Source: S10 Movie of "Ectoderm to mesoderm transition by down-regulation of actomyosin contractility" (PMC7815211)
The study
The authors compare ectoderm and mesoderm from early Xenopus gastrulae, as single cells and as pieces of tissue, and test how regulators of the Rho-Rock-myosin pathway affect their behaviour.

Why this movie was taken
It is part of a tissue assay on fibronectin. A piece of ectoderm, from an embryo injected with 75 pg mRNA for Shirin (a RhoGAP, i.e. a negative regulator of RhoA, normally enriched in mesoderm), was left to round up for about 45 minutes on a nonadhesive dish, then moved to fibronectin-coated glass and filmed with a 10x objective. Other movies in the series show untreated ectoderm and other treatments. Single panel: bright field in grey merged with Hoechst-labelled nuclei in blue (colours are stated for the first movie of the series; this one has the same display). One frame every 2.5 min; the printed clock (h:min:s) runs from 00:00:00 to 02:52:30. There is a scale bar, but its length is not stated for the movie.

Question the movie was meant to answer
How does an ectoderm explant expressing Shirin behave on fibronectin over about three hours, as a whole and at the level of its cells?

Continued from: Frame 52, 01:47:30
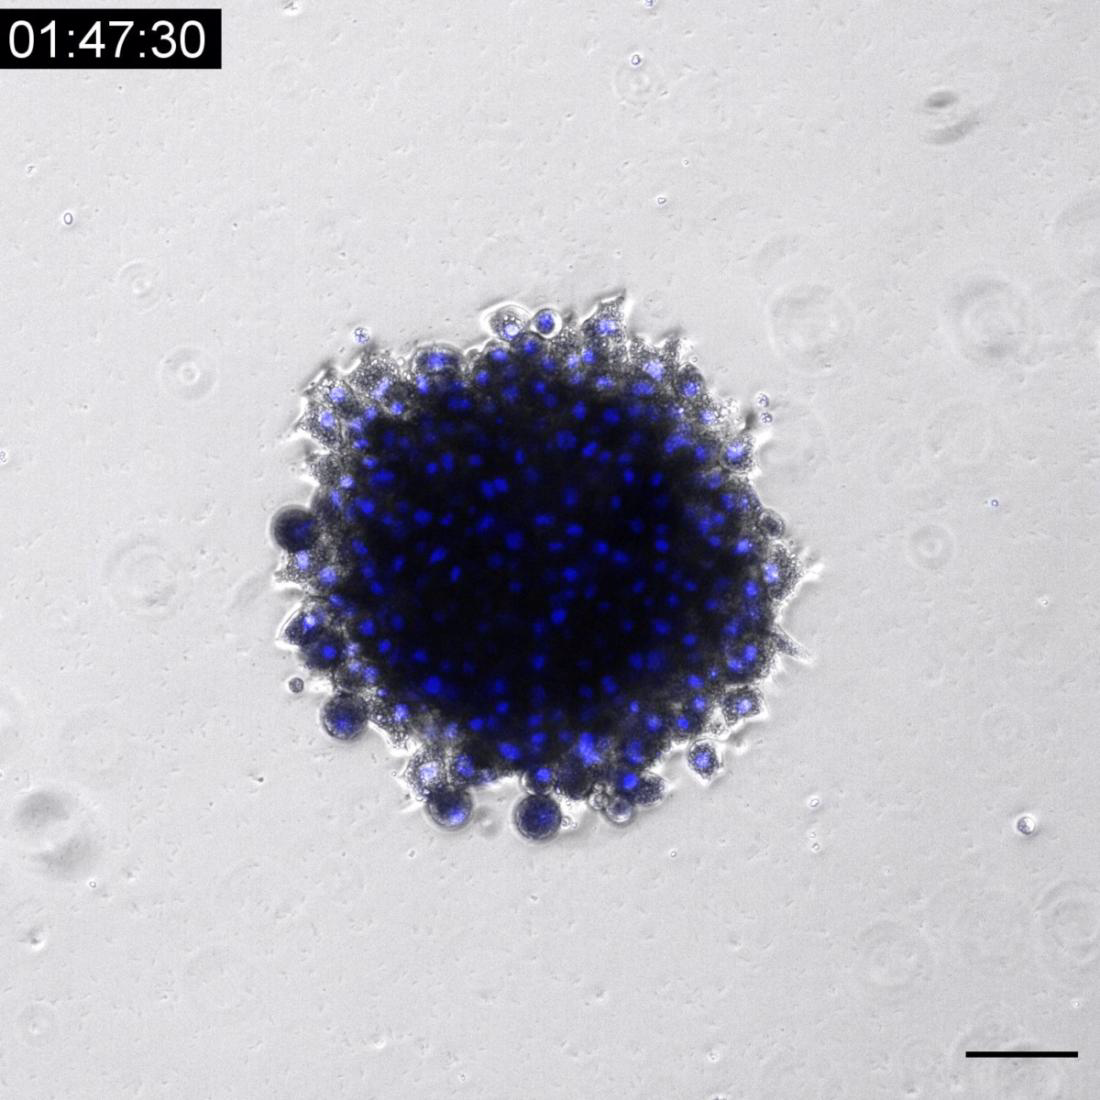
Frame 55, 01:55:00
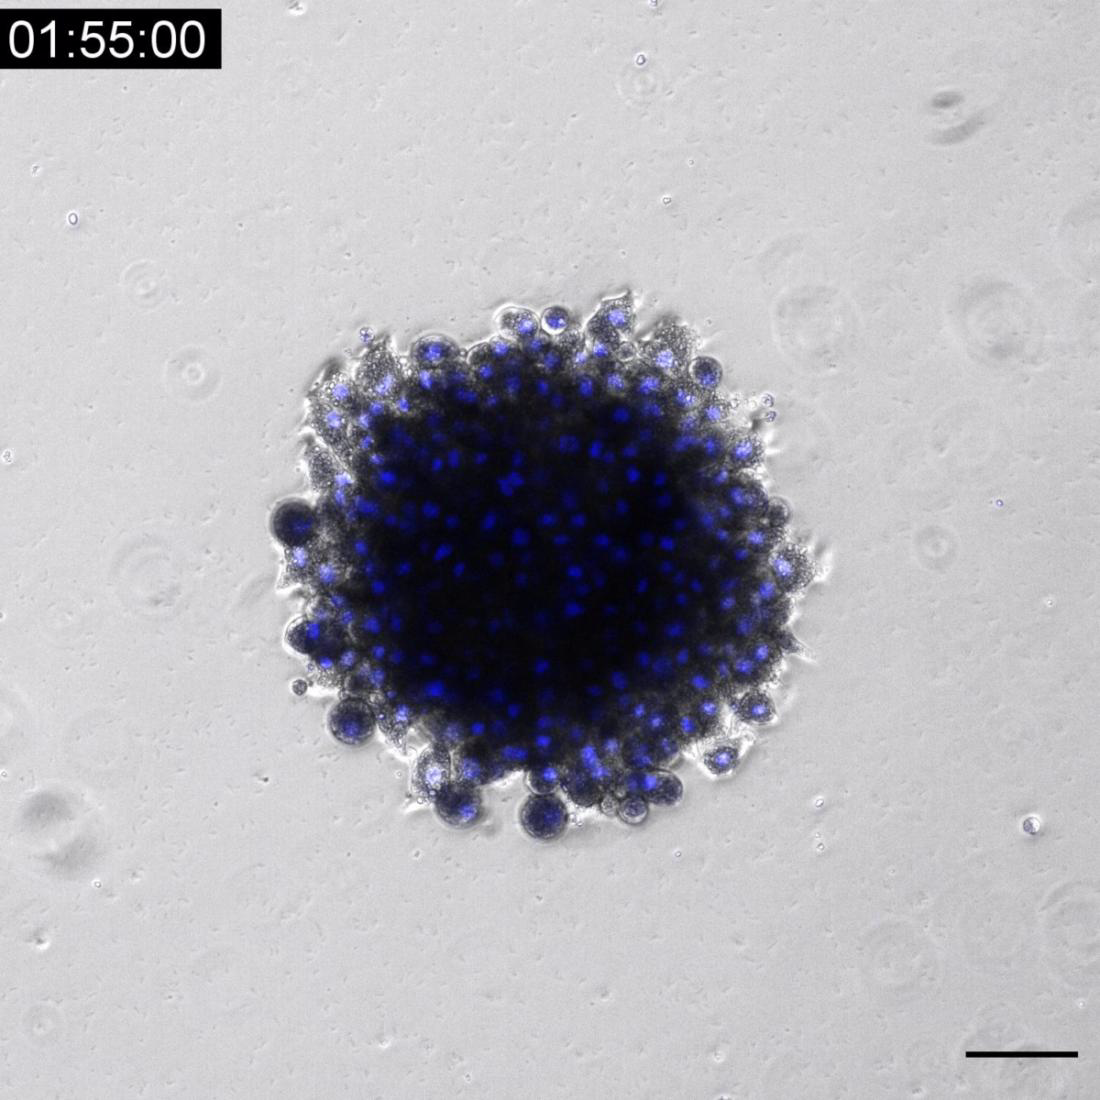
Spreading is again proving reversible: some rim cells retract and round up while others keep flattening on the fibronectin. At the peaked end of the indented flank, a granular rim cell that had been gaining a smooth outline becomes a smooth, dark sphere by about 01:52:30, its nucleus moving with it. Nearby, the fan-shaped cell that had led the rim starts to draw its front back. The rounded cell beside the cluster of small spheres withdraws its pointed edge and becomes a blunt lobe by 01:55. Such cells have probably lost integrin grip, letting the remaining cortical tension pull them in, so Shirin-expressing cells can evidently still round up. Mitotic rounding is possible too, but no division is seen.

The nearly detached cell is still exploring the substrate. It shifts slightly outward, then draws out a thin, bright-edged skirt around its compact body by 01:55, so earlier compaction was a pause rather than the end of spreading.

At the corner beyond the indented flank, a bright gap opens behind an elongated rim cell by 01:52:30, which suggests weakening contact with the tissue. Overall, loosening stays at the margin: the core remains thick, and its nuclei largely keep their arrangement.

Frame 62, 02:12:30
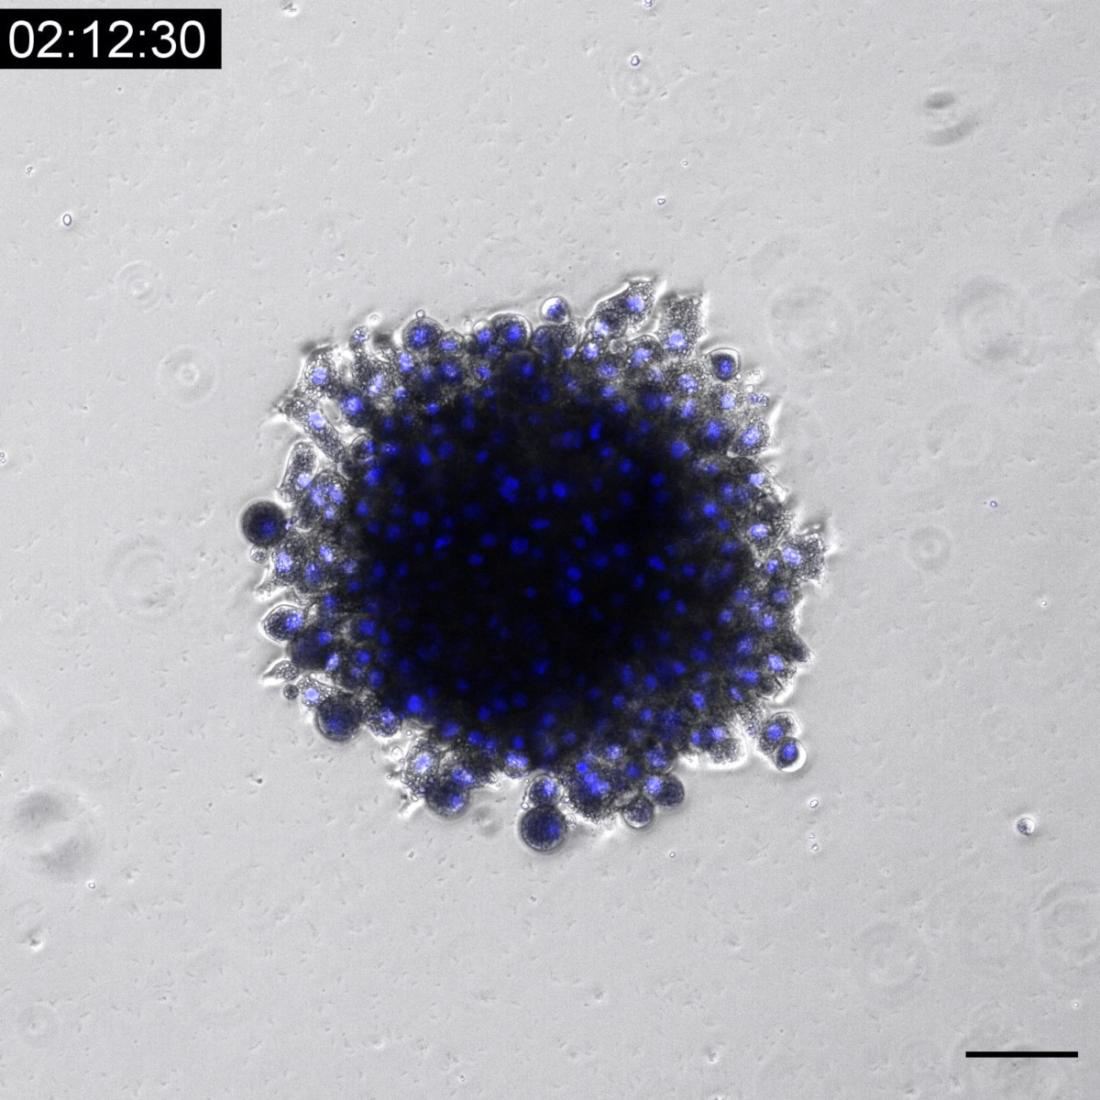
The rim is expanding around most, but not all, of the explant as marginal cells spread individually; the covered area is now about half as large again as at the start. At the corner beyond the indented flank, gaps grow around elongated cells still linked to the tissue at their inner ends, and at the near end of that flank two neighbours extend separate protrusions. Integrin traction is probably stretching cadherin contacts until they part sideways but hold behind, as lowered cortical tension under Shirin might allow.

Two stretches do not take part. The sphere-bearing margin hardly moves, and at the peak the fan-shaped former leader withdraws completely, settling as a smooth dome against the rim by about 02:05, so even a cell that led for most of an hour can lose its grip. On the lagging flank, another cell pushes out a pointed protrusion, while its smooth, dark sphere moves outward without flattening, probably displaced by spreading neighbours rather than crawling.

The nearly detached cell loses its skirt and rounds up by about 02:00. By 02:07:30 it sits with a second compact cell just off the rim. That partner is a neighbouring rim cell whose separate nucleus was already visible and has moved outward to meet it, so the pair is not a division. Neither has dispersed.

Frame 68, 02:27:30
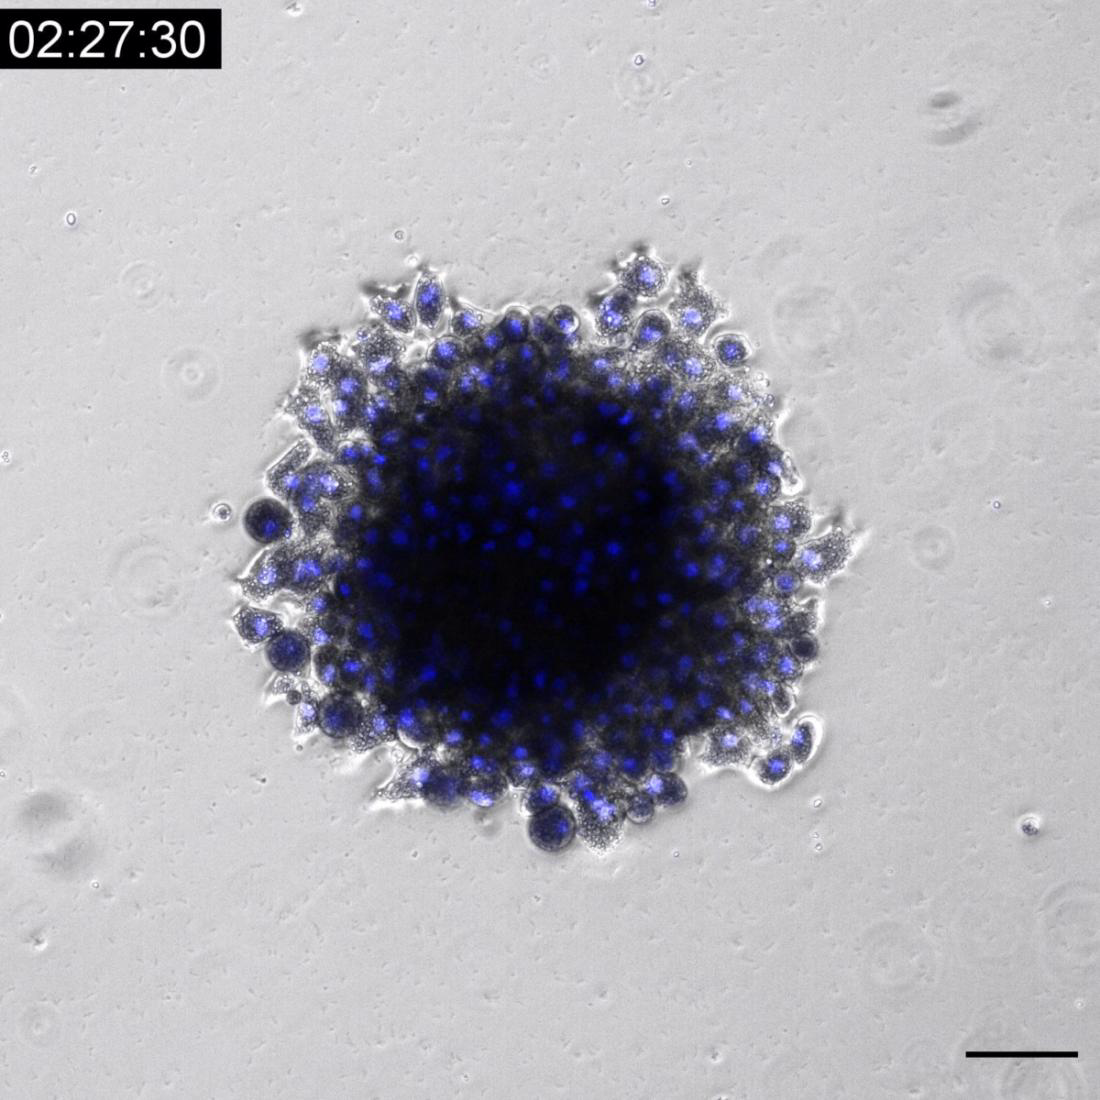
Rounded cells can still be recruited into spreading late in the assay. On the rim between the two most advanced corners, a smooth, round cell elongates outward from about 02:17:30. By 02:27:30 it lies beside a spreading neighbour with its nucleus well outside its former position, so rounding there was not a terminal state. Nearby cells stay round and leave a notch in the margin, so recruitment remains cell by cell.

The pair just off the rim also regrips the fibronectin: its cells shift sideways, and one lengthens with a thin, curved fringe by 02:25. On the lagging flank, cells advance on either side of the smooth, dark sphere, which hardly moves or flattens, as expected if it has little substrate grip.

The granular band widens, especially on the side of the long spreading flank, as the opaque core shrinks, probably because thick tissue thins or feeds cells outward. Lowered RhoA activity could favour this cycling between rounding and spreading, but no cell disperses from the explant.

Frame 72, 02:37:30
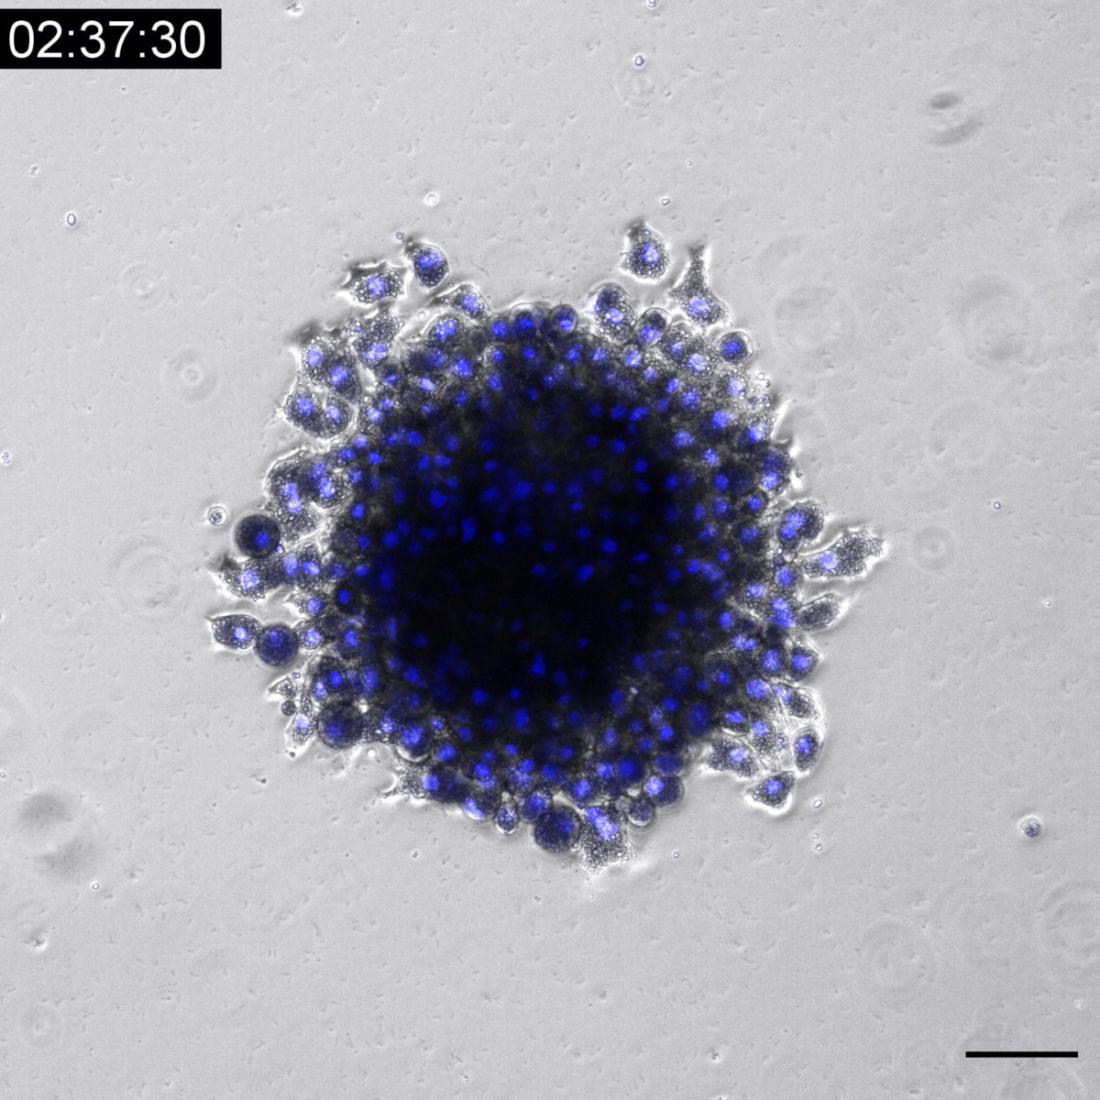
Rim cells are now crawling outward as individuals, and the leading ones are coming away from the tissue. At the corner beyond the indented flank, two cells move steadily outward with their nuclei, leaving clear substrate behind them by 02:37:30. At the near end of the indented flank, a cell with a spiky front also pulls clear of the rounder cell behind it, while its neighbour draws out a long, narrow process from about 02:35. Front traction through integrins has probably overcome cadherin contacts at the rear, although thin links may go unresolved at 10x. Dispersal is therefore starting, though these cells are still close to the rim.

The other end of the indented flank joins in: one spread cell lengthens outward and a neighbour extends beside it. On the lagging flank, a spread cell advances with a smooth, unspread sphere joined to its rear, and both move away from the tissue, so a gripping cell is probably towing a non-gripping one by their contact. Behind the pair that met just off the rim, more granular cells with distinct nuclei emerge as the darkest part of the core recedes, so the mass is probably thinning and supplying the margin. Lowered RhoA activity could favour this loosening, yet several spheres stay round and a thick core persists.

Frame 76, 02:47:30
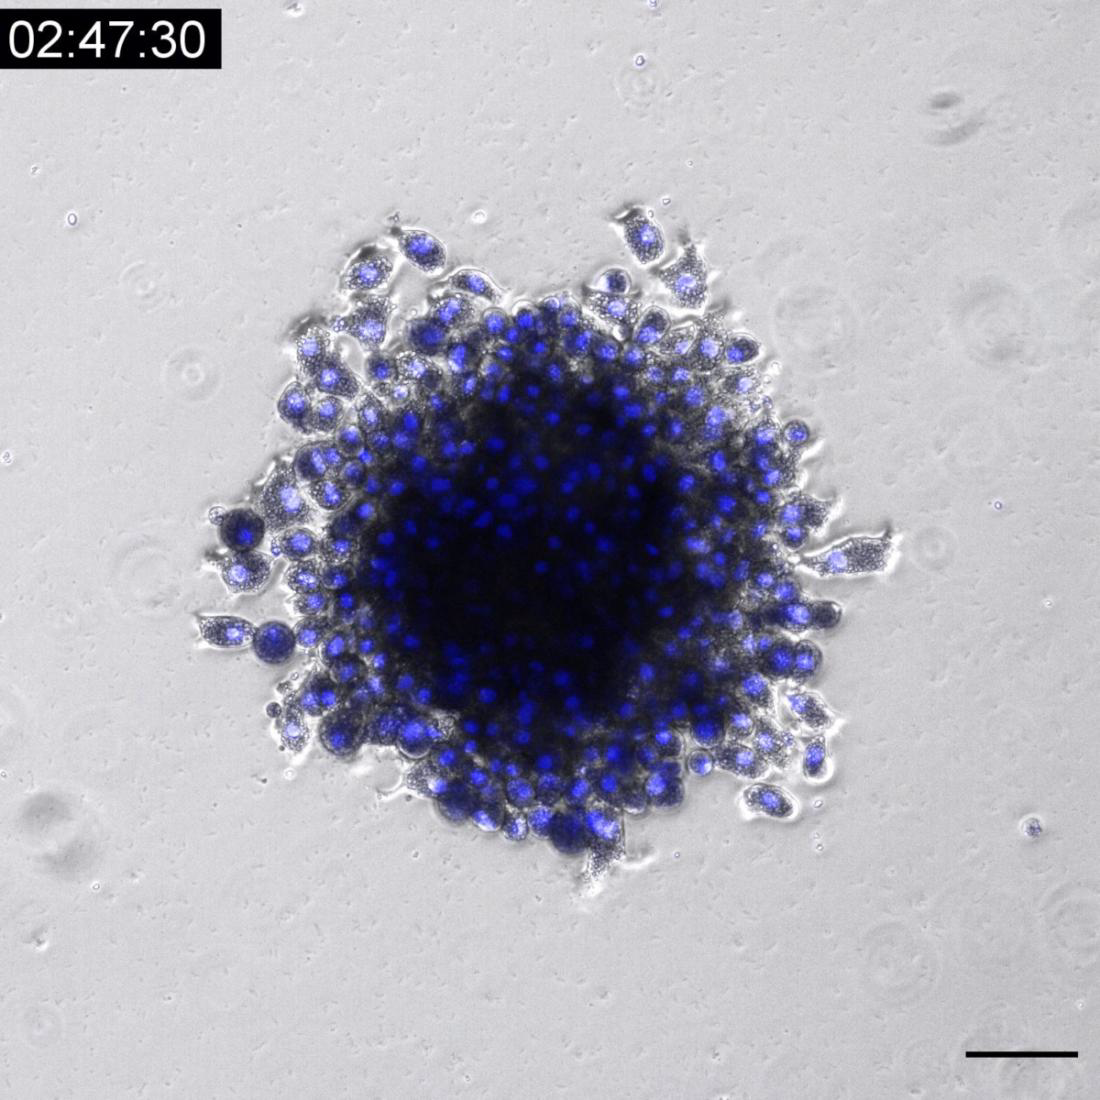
Leading cells are separating further from the explant by crawling: each advances its front, brings its nucleus up and thins its tail. At the corner beyond the indented flank, the two leading cells move steadily outward, widening the clear substrate behind them. At the near end of the indented flank, the lead cell elongates, while its neighbour's nucleus moves up as its long process shortens, so that process probably anchored to the fibronectin and drew the body forward. At the flank's other end, the elongated cell trails a slender tail to the rim, probably its last stretched contact. One of the pair off the rim is now elongated with a clear gap behind it.

Rounding continues alongside: beside the tailed cell, a neighbour shortens into a smooth lobe. On the lagging flank, one smooth, dark sphere shifts outward with the spread cell beside it, unflattened and so probably carried, and the sphere joined behind another leading cell stays round as well.

The thick core still recedes slowly, so dispersal remains a rim behaviour. Shirin-weakened contractility is a plausible cause: at this age the untreated ectoderm of the companion movie is still a cohesive ball with only small, local protrusions.

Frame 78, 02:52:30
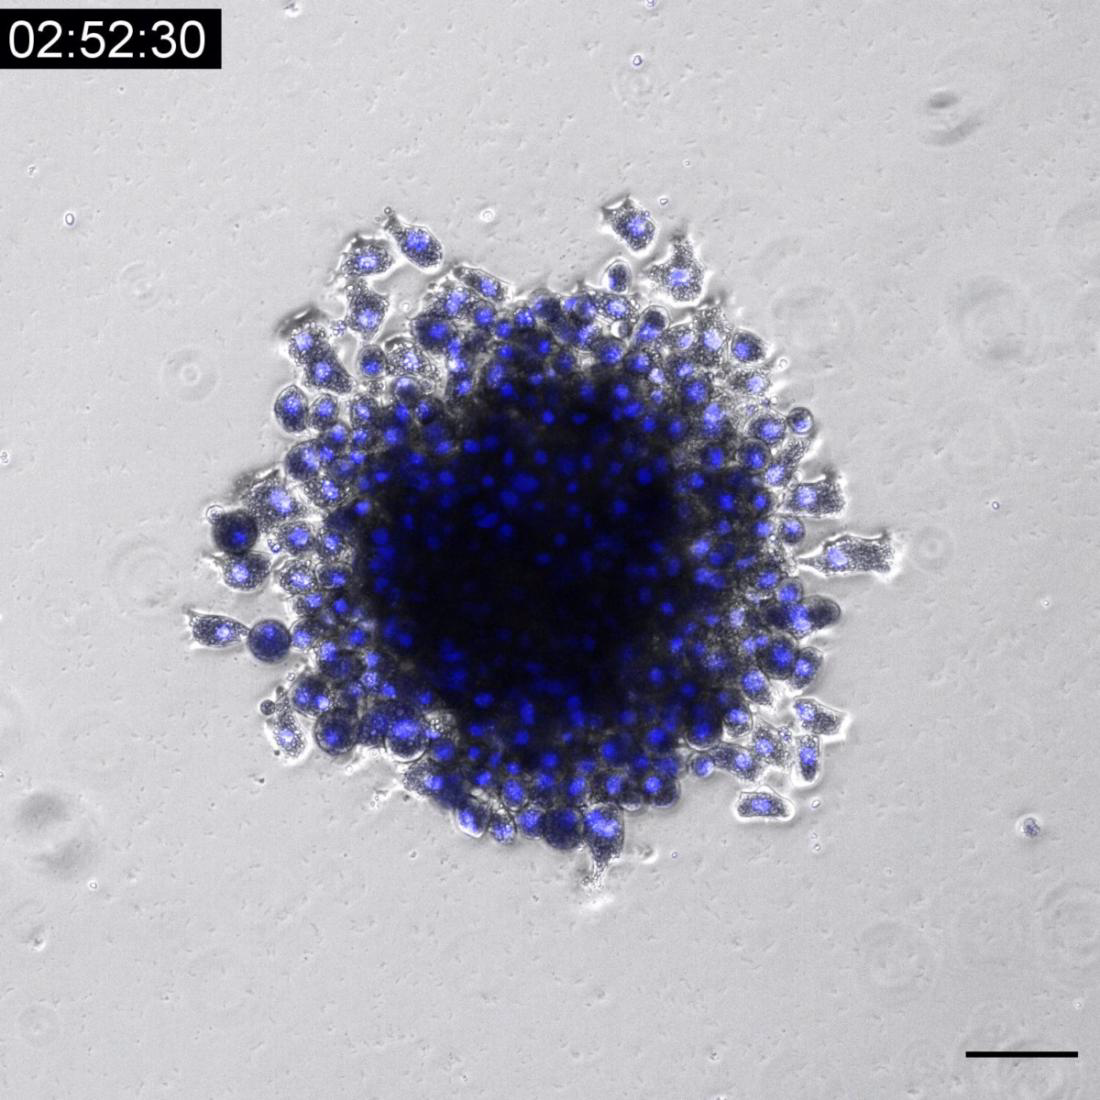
Front-led crawling continues to the end of the movie. At the near end of the indented flank, the lead cell and its broadening neighbour advance, nuclei included, and the two leading cells at the corner beyond edge outward too. At the flank's other end, another rim cell now moves out beside the elongated one, its nucleus following a broad, ragged front. The elongated cell keeps its slender rear link and does not advance, so that contact may be holding it back. The detached cell off the rim widens along its outer edge without clearly escaping, and the smooth, dark sphere barely moves.

After nearly three hours, the explant covers about 1.8 times its starting area: a loosened rim of individually spreading cells, a few almost free, surrounds a thick, multilayered core, while the sphere-bearing margin has hardly advanced. Integrin traction has probably overcome adhesion mainly at the margin. In the companion movies, untreated ectoderm ends no larger than it began, and Rock-inhibited ectoderm spreads about as far as this explant but as a mostly continuous sheet. Shirin therefore probably permits the spreading, and the parting of cells may need more than lower Rock activity, though each condition is a single explant. Persistent rounded cells suggest that residual tension or poor grip still limits spreading.

